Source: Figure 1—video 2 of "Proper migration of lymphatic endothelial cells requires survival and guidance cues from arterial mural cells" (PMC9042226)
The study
The authors use live imaging of transgenic zebrafish embryos, together with cell ablation and inhibitors, to ask whether vascular mural cells (MCs) and lymphatic endothelial cells (LECs) interact while the trunk lymphatic network forms.

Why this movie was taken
It is part of the basic description, with no ablation or drug reported. It is a confocal time-lapse (z-stack images) of the trunk of a living Tg(lyve1b:mCherry);Tg(kdrl:TagBFP);TgBAC(pdgfrb:GFP) embryo at 2 days post fertilization. Grey/white is lyve1b:mCherry (lymphatics and veins). Magenta is kdrl:TagBFP (blood vessels). Green is pdgfrb:GFP, expressed at high level in MCs. Veins carry both lyve1b and kdrl signal, whereas lymphatic cells carry lyve1b only, so the combination separates the two. The colour assignment follows the legend of the matching still figure. It is a single panel; no clock or scale bar is visible in the frames supplied, and the frame interval is not stated. The file has about 29 distinct images, so many frames are repeats.

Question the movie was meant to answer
Where are lymphatic endothelial cells and pdgfrb-positive cells relative to the intersegmental vessels, and how do their positions and shapes change over time?

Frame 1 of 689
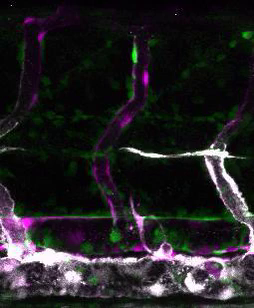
The trunk is building its lymphatic network from veins. In zebrafish, secondary sprouts leave the posterior cardinal vein at about 30–32 hours (PMC11457512). Some connect to primary intersegmental vessels (ISVs) and make them venous, while others supply lymphatic endothelial cells (LECs) that gather at the horizontal myoseptum. From other work, LECs then migrate along arterial ISVs dorsally and ventrally to form the trunk lymphatics, guided partly by chemokine and Vegfc signals (PMC11457512, PMC6397306). Mural cells, which support vessel walls, appear on arterial ISVs around this time (PMC8537713); the movie asks where they sit relative to the LECs.

Here, venous remodelling is well advanced but lymphatic assembly is early. The cardinal vein is rich in lyve1b beneath the darker dorsal aorta. The central ISV carries kdrl with little lyve1b, so it is probably arterial, whereas a flanking ISV has a strongly lyve1b-positive ventral half running toward the vein. From that vessel's level at the myoseptum, a slender lyve1b-positive, kdrl-poor cell, probably a LEC, extends toward the arterial ISV, its tapered tip stopping just short. A venous sprout carrying both markers rises past the aorta near that ISV's base. One elongated, strongly pdgfrb-positive cell, a likely mural cell, lies against the ISV's dorsal part. A rounded pdgfrb-positive cell, possibly a mural cell precursor, sits at the ISV's root over the aorta; weaker pdgfrb signal elsewhere is less specific.

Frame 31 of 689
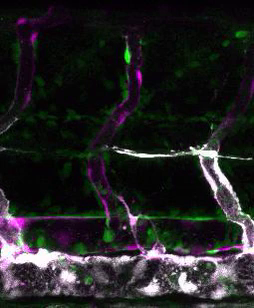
The LEC is closing on the central ISV at the myoseptum while, below it, a venous sprout turns toward the same vessel. Measured against the ISV wall, since the whole trunk has drifted, the LEC's tip has crossed most of the remaining gap and now nearly touches it, ending in fine, split processes. Short lyve1b-positive spikes also appear at its other end, beside the venous ISV. Such protrusions probably probe for guidance cues or adhesion, and in other work arterial ISVs provide both a substrate and chemokine.

The sprout, which carries lyve1b and kdrl, pointed dorsally before. Its tip now bends against the ISV's lower part, and the rounded space at its base has shrunk. This could be the start of a connection that would make the ISV venous, so its arterial identity is still provisional; overlap in depth could also mimic contact.

The dorsal mural cell keeps its place on the ISV, its body slightly more compact. A pdgfrb-positive cell at the ISV's root now shows a thin extension toward the vessel.

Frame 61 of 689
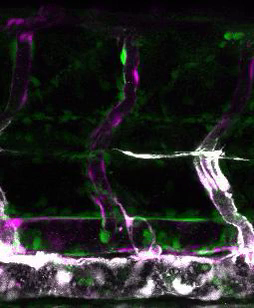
The LEC's approach to the central ISV is not holding. Relative to the vessel wall, the LEC has pulled back slightly, and its fine split processes have given way to one tapered tip across a small gap. Cycles of extension and retraction are typical of cells sampling a substrate, so the earlier near-touch was probably exploratory rather than a stable adhesion.

At its other end, short lyve1b-positive spikes fan dorsally along the venous ISV. Just below the myoseptum, that vessel's two bright walls appear as several parallel lyve1b-rich strands. These match the same two walls recorded twice with a small sideways shift, so movement during the z-stack explains them better than rearranging cells or a narrowing lumen, and some of the spikes may be doubled too.

The venous sprout keeps its reach to the central ISV. Its blunt tip has thinned into a strand along the lower wall and its basal arch has rounded out, which strengthens the case for a forming connection but shows no shared lumen. The dorsal mural cell stays put, with a thin pdgfrb-positive process now clearer ventrally along the wall.

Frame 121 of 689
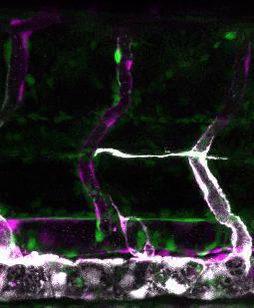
The LEC has resumed its advance and now meets the central ISV at the myoseptum, so the earlier withdrawal was a pause. Its tapered tip first split into fine branches near the wall, then merged into a thicker end that hooks ventrally beside the vessel. The cell's bulk has moved forward, leaving a thin rear strand, as expected if a leading edge gains traction and the body follows. The hook may be the first turn along the vessel, though contact in depth is unproven.

On the venous ISV, the doubled strands have resolved into two walls around a clear lumen, as expected if only movement had split them. The lyve1b-positive process on that vessel's far side has shortened by roughly a quarter, so this end of the lymphatic line is drawing back while the other advances.

The venous sprout's upper strand now stands apart from the central ISV's wall, weakening my earlier case for a connection. The dorsal mural cell keeps its place and ventral process, while the pdgfrb-positive cell at the ISV's root looks more elongated along the wall.

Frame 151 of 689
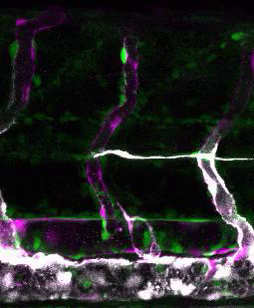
The LEC has gone from meeting the central ISV to overlapping it. Relative to the vessel, which has drifted, its tip has moved past the near wall to about two-thirds of the vessel's width. The ventral hook has straightened into a point, so it was not a lasting turn; the cell may be crossing the vessel or exploring its surface, though depth is unresolved.

On the far side of the venous ISV, the short lyve1b-positive, kdrl-poor process has lengthened sharply along the myoseptum and now leaves the field. The lymphatic line is thus growing both ways, through either one long LEC or two cells meeting at the vein.

One wall of the venous ISV has thickened locally with lyve1b, perhaps as an endothelial cell body shifts. The venous sprout's tip has shortened slightly and remains off the central ISV, further weakening the case for a connection. Both pdgfrb-positive cells on that ISV hold position, the root cell still elongated along the wall.

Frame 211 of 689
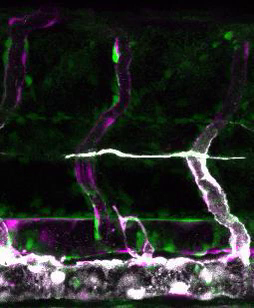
The LEC has now crossed the central ISV instead of turning along it. Measured against the drifting vessel, its tip first reached the far wall, then pushed about one vessel width beyond it, staying on the myoseptum. Probably the horizontal boundary still guides this cell more strongly than the arterial wall; in other work, LECs gather here before leaving dorsally or ventrally along arterial ISVs (PMC6397306).

The process beyond the venous ISV now ends inside the field. Drift accounts for most of this, so its fast growth has stalled. A new, faint lyve1b-positive strand lies dorsal to it, of unknown origin.

The thickening on the venous ISV has dispersed, and a different wall segment now bulges inward, supporting shifting endothelial cell bodies. The venous sprout remains separate from the central ISV. The dorsal mural cell stays anchored, while the root pdgfrb-positive cell has lost its swollen end and lies flatter along the wall, as expected of a cell spreading on a vessel.

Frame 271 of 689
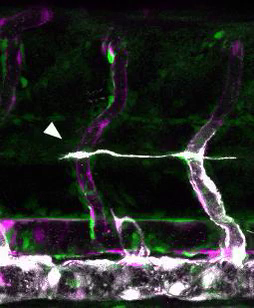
The LEC has slowed at the central ISV and is gathering its mass there. Measured against the vessel, its tip made one short further advance along the myoseptum, fraying into fine processes, then held while the part lying over the ISV thickened into a lyve1b-rich swelling and the trailing strand thinned. The cell body has probably flowed forward to its leading end, as in a pause before choosing a direction. This softens my last note: the cell crossed, but it has not simply gone past the vessel. The authors' arrowhead marks this site. No clear dorsal or ventral turn is visible yet, and the bright pdgfrb-positive cells sit well above and below, so this pause shows no obvious mural cell contact.

The process beyond the venous ISV lengthened slightly, then withdrew, and the faint dorsal strand disappeared, so both look exploratory. The venous ISV's wall thickening shifted again, opening its narrowed part. The sprout remains separate, and both pdgfrb-positive cells stay attached.

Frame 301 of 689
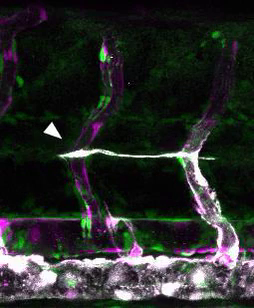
The LEC is still paused over the central ISV. Measured against the vessel, which drifted again, its tip has drawn back slightly from its farthest reach and its frayed end has become one smooth taper. The lyve1b-rich bulk still lies across the ISV with no dorsal or ventral turn, so the cell is probably still sampling this site. Beyond the venous ISV, the opposite process has lost nearly half its length, which supports exploratory extension over steady growth.

Both pdgfrb-positive cells on the central ISV now look paired. The two pairs are similarly spaced and the ISV wall is doubled too, so movement during the z-stack is a likelier cause than division. The dorsal cell holds its position, while most of the root cell's signal has gathered at the level of the aorta's roof above a thin ventral tail, as if its body is being drawn up onto the ISV.

Along the venous ISV, lyve1b-rich wall mass has shifted toward the myoseptum, leaving ragged wall below; endothelial rearrangement or the same movement could produce this. One limb of the venous sprout has filled with a kdrl-rich swelling at its base while the other has dimmed, suggesting an endothelial cell body is moving there. The sprout remains unconnected to the central ISV.

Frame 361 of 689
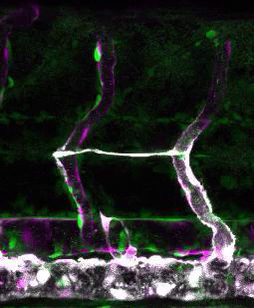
The LEC has ended its pause and turned along the arterial ISV, choosing mainly the ventral direction. Fine lyve1b-positive processes first frayed out at the vessel's far wall, then the lower ones merged into a thicker branch running down that wall. A thinner, fainter strand follows the wall dorsally, so the cell may be sampling both routes. The swelling over the ISV thinned as the branch grew, as if cytoplasm is flowing into it. The process beyond the venous ISV vanished, consistent with commitment at this end.

The ventral branch grows along the same wall that carries thin pdgfrb signal from the root cell, and the dorsal strand leads toward pdgfrb-positive cells above. Mural cells could therefore guide or anchor the LEC, but shared position does not show contact or signalling.

The pdgfrb-positive cells are single again, as expected if movement had paired them. The root cell has withdrawn its ventral tail and sits as a compact body at the aorta's roof with a thin process up the wall, so it is moving onto the ISV as the LEC comes down. The venous ISV's ragged wall is smooth again, so that change was brief. The sprout's tip has broadened with lyve1b- and kdrl-rich cell material but remains separate from the ISV.

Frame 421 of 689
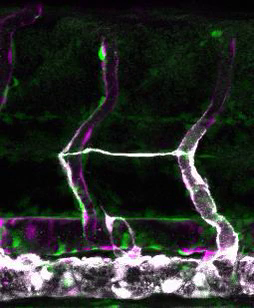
The LEC is extending ventrally along the arterial ISV, and its cell mass is following the turn. The ventral branch has become a thicker, more continuous lyve1b-rich strand on the same wall, reaching close to the root pdgfrb-positive cell, while the segment crossing the ISV has thinned to a fine cord. Cytoplasm is probably streaming round the corner into the new leading branch. The faint dorsal strand persists without comparable thickening, so ventral migration still dominates, but weak venous-type lyve1b in the wall could contribute to that strand.

The root cell has changed from a compact body at the aorta's roof into a thin pdgfrb-positive line whose brightest part lies farther dorsally, by about a quarter of the distance from roof to myoseptum. The mural cell is probably migrating up the wall as the LEC grows down it, so the two converge on one track; this fits guidance or adhesion without proving either. The dorsal mural cell stays anchored; its brief doubling was again movement.

The venous sprout's swollen tip has slimmed, with a fine dorsal process, but remains separate from the ISV.

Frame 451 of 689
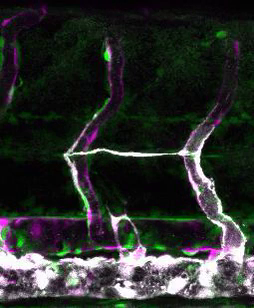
The LEC is now building up its dorsal arm along the arterial ISV while keeping the ventral one, so ventral migration looks less exclusive than I suggested. After allowing for drift, the cell's corner at the myoseptum stays fixed to the vessel wall. The dorsal lyve1b strand has brightened and now meets a thin pdgfrb-positive process below the dorsal mural cell, while the ventral arm still overlaps the root cell's flattened pdgfrb signal. Mural cells thus line both routes, which fits guidance or adhesion without proving either. The cord back to the venous ISV has thinned, probably as cytoplasm moves into the arms; whether one cell or two supplies them is unclear.

The venous sprout has become more exploratory: a second shoulder has formed, with fine processes rising dorsally from both, and one limb has thickened toward the vein. It remains unconnected to the ISV. Short spikes roughen the venous ISV's outer wall, suggesting continued endothelial or overlying LEC activity there.

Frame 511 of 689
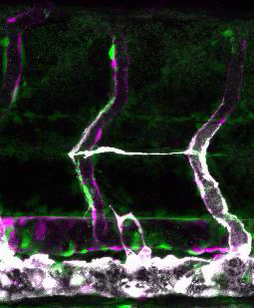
The LEC is withdrawing from its ventral route and investing in the dorsal one, which reverses my earlier reading that ventral migration dominated. The thick lyve1b-rich ventral arm thinned early in this interval to a broken strand with fine side processes, losing about half its signal, while the dorsal arm stayed continuous and by the end had more than doubled along the arterial ISV wall. The cord just before the ISV also thickened, so cytoplasm has probably flowed back through the corner, which remains fixed at the myoseptum.

As lyve1b faded ventrally, pdgfrb signal from the root cell became prominent along the same wall, with beads reaching toward the corner. Its bright body now lies clear of the aorta, part-way up the ISV's ventral half, so the mural cell has probably kept migrating dorsally, though loss of overlying LEC may also unmask part of it. Either way, a shared track did not keep the LEC there.

The venous sprout's dorsal process lengthened almost to the ISV, then shortened, leaving a gap, so this was probably exploration. The venous ISV's spikes smoothed away, as expected of transient protrusions.

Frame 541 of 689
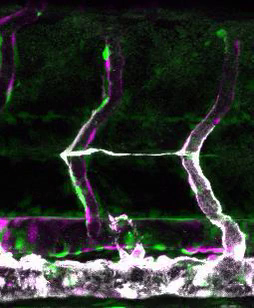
The venous sprout is breaking down rather than reaching the central ISV. In one abrupt step, its continuous limbs become beads and ragged gaps, its dorsal process disappears, and its arch becomes clumped remnants carrying lyve1b and kdrl, while two pointed stumps stay attached to the vein. Death of the distal endothelial cell with fragmentation is the likeliest reading; severing and retraction of thin limbs is possible. Movement during the z-stack is less likely because neighbouring vessels remain intact. The cause, including possible light damage, cannot be told.

The LEC keeps its corner at the myoseptum and both arms. Its ventral arm has regained part of its lyve1b and is again a smoother strand near the corner, without side processes, beside the root cell's pdgfrb signal, so the ventral withdrawal was temporary. Dorsally, a brighter pdgfrb-positive segment meets the LEC's arm at the ISV bend, consistent with a mural process lining that route. The venous ISV's wall has smoothed around a more even lumen.

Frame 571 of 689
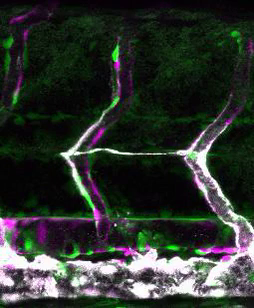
The dead or severed sprout is being cleared while the LEC shifts its mass into both arms on the arterial ISV. Of the sprout's clumped remnants, only tiny specks remain over the aorta, and the stumps on the vein have shortened. This loss in one step favours fragmentation of the distal cell over simple retraction. Macrophages may have removed the debris, but they are unlabelled.

The LEC's cord has thinned where it crosses the ISV, while both arms have brightened and the corner stays at the myoseptum. Cytoplasm has probably flowed through the corner into the arms. The ventral arm is thicker and reaches farther along the root mural cell, with lyve1b now overlapping much of its pdgfrb signal; the dorsal arm still meets the pdgfrb-positive segment at the bend. The shared tracks on both routes thus persist, consistent with mural cell guidance but not proof of it.

On the venous ISV, lyve1b-rich wall has thickened just below the myoseptum, and a small pdgfrb-positive spot of uncertain identity is now clear at the LEC cord's junction.

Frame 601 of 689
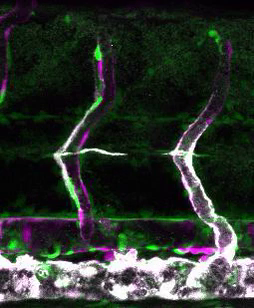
The LEC has let go of the venous ISV and now sits on the arterial ISV as a separate cell. In one step, the cord along the myoseptum parted: its arterial side ends in a smooth taper partway across, and only a short lyve1b-positive spike remains at the venous ISV, with another fine one on the opposite side. The LEC's corner and both arms are intact and no beads lie in the gap, so this looks like a trailing end retracting, unlike the sprout's fragmentation. The leading arms are probably anchored firmly enough that the rear adhesion, or a junction with a second cell at the vein, gave way.

Dorsally, the pdgfrb-positive segment now overlaps more of the LEC's arm below the bend, and root-cell signal still flanks the ventral arm. Both shared tracks therefore outlast detachment, as expected if mural cells help hold the LEC there.

On the venous ISV, the lyve1b-rich thickening below the myoseptum has thinned and the small pdgfrb spot at the junction is gone. The sprout's stumps have shrunk to a blunt mound on the vein.

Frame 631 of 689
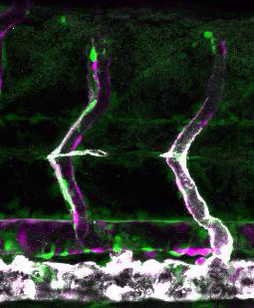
The detached LEC is now pulling in its rear, moving toward its anchorage on the arterial ISV. Measured against that vessel, the free end along the myoseptum has shortened by roughly a sixth, and the gap to the venous ISV has widened by about half. The taper has become a broader end with a small dark-centred loop, probably a flattened or split retracting tip, although a new exploratory protrusion could look similar. The shortening supports the earlier reading that the rear adhesion gave way and cytoplasm is being drawn forward.

The corner and both arms hold. Ventrally, lyve1b still runs beside the root cell's pdgfrb signal, and dorsally the LEC still meets the pdgfrb-positive segment at the bend, so the mural cell association persists while the rear retracts.

At the venous ISV, the lyve1b-positive spike facing the LEC has become a short, thick wedge and the opposite one has faded, as if this side is withdrawing too. A textured patch carrying lyve1b now lies within that vessel's outline below the myoseptum, probably shifting endothelial material.

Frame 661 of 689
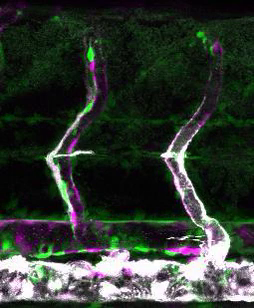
The LEC keeps drawing its rear toward the arterial ISV. Measured from the corner at the myoseptum, the free end has lost roughly another fifth of its length, and the gap to the venous ISV has widened. The small loop has collapsed into a single slim tip, which favours a retracting end over the new protrusion I left open. The ventral arm has gained lyve1b signal while the dorsal arm has not, so withdrawn cytoplasm is probably being taken up mainly ventrally. There the LEC lies along the root cell's pdgfrb signal, and dorsally it still meets the pdgfrb-positive segment at the bend. Its mass is thus concentrating where mural cells line the vessel, consistent with anchorage but not proof.

At the venous ISV's base, lyve1b-rich material has expanded abruptly, and jagged, kdrl-poor streaks now reach across the aorta. These could be thin protrusions, but straight, broken streaks also fit bright material moving during scanning. The old sprout's mound has rounded, as if its remnant is being absorbed into the vein wall.

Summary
Lymphatic endothelial cells (LECs) arise from veins, gather at the horizontal myoseptum, and in other work then migrate along arterial intersegmental vessels (ISVs) (PMC6397306, PMC11457512). Here, times are frame numbers because the interval is not stated. A lyve1b-positive, kdrl-poor cell, probably one LEC, stretched from the venous ISV toward the probable arterial ISV (frame 1). It came close, drew back and advanced to meet the vessel (31–121), then crossed it (151–211) and paused (271–301). By 361 it had turned along the far wall, ventrally first. A dorsal arm strengthened by 451, while the ventral arm lost about half its signal around 511 and recovered by 541–571. The corner stayed at the myoseptum throughout. The cord to the venous ISV parted at 601, and its free end retracted through 661, leaving the LEC on the arterial ISV. Meanwhile, one pdgfrb-positive cell stayed anchored dorsally on that wall, and another moved up it from the root toward the LEC. A venous sprout never visibly joined the ISV; it broke up at 541 and was largely gone by 571.

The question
The movie answers this partly. It clearly shows the LEC moving from myoseptum to ISV and changing from a single horizontal strand into two arms along one wall (frames 151, 361, 541, 661). Strongly pdgfrb-positive cells already lay on that wall, dorsally and at the root, before the LEC turned (1, 151). The dorsal cell kept its place. The root cell did not: it began rounded over the aorta (1–61), elongated (121–271), gathered at the aorta's roof (301–361), then moved dorsally as a thin body (421–511) to nearly halfway up the ISV's ventral half. This shift is about three-quarters of the distance from aorta roof to myoseptum. From 361 the LEC's ventral arm and the root cell converged on one track; by 541–661, the dorsal arm met a pdgfrb-positive segment at the bend. Only one ISV shows the full sequence, contact in depth is unresolved, and no perturbation tests whether mural cells guide the LEC.

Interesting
1. The LEC detached from the venous ISV only after both arms had grown (571–661). Firm anchorage on the arterial ISV may let the rear release, or a junction between two LECs may have broken. Long arms are not always needed: in another movie of this study (Figure 1—video 4), a LEC's cord along the myoseptum parted within about half an hour, while the cell had only short processes, and its long dorsal arm grew later. Separation is clear; its cause is uncertain. Mosaic membrane and nuclear labels with a junction reporter would show whether one cell or two were involved, and severing the arms by laser would test anchorage.

2. The venous sprout fragmented abruptly (541) and its remnants disappeared (571). This could be pruning of an unconnected sprout by cell death, or light damage. In another embryo of this study (Figure 1—video 1), a lyve1b-positive sprout linking vein and myoseptum also broke into beads, so such breakdown recurs, but that embryo was imaged live too. Breakdown is clear; death is likely but unproven. A caspase reporter, labelled macrophages and lower-dose controls would distinguish these.

3. The LEC crossed the ISV's near wall and chose the far one, where the root pdgfrb-positive cell was moving up as the LEC came down. That side may carry adhesive or chemokine cues that draw both cells, one may attract the other, or tissue geometry may favour it. The convergence is clear; confidence in any cause is low from one vessel. Scoring LEC and mural cell sides and movements across many ISVs, then ablating single mural cells before the turn, would test this.

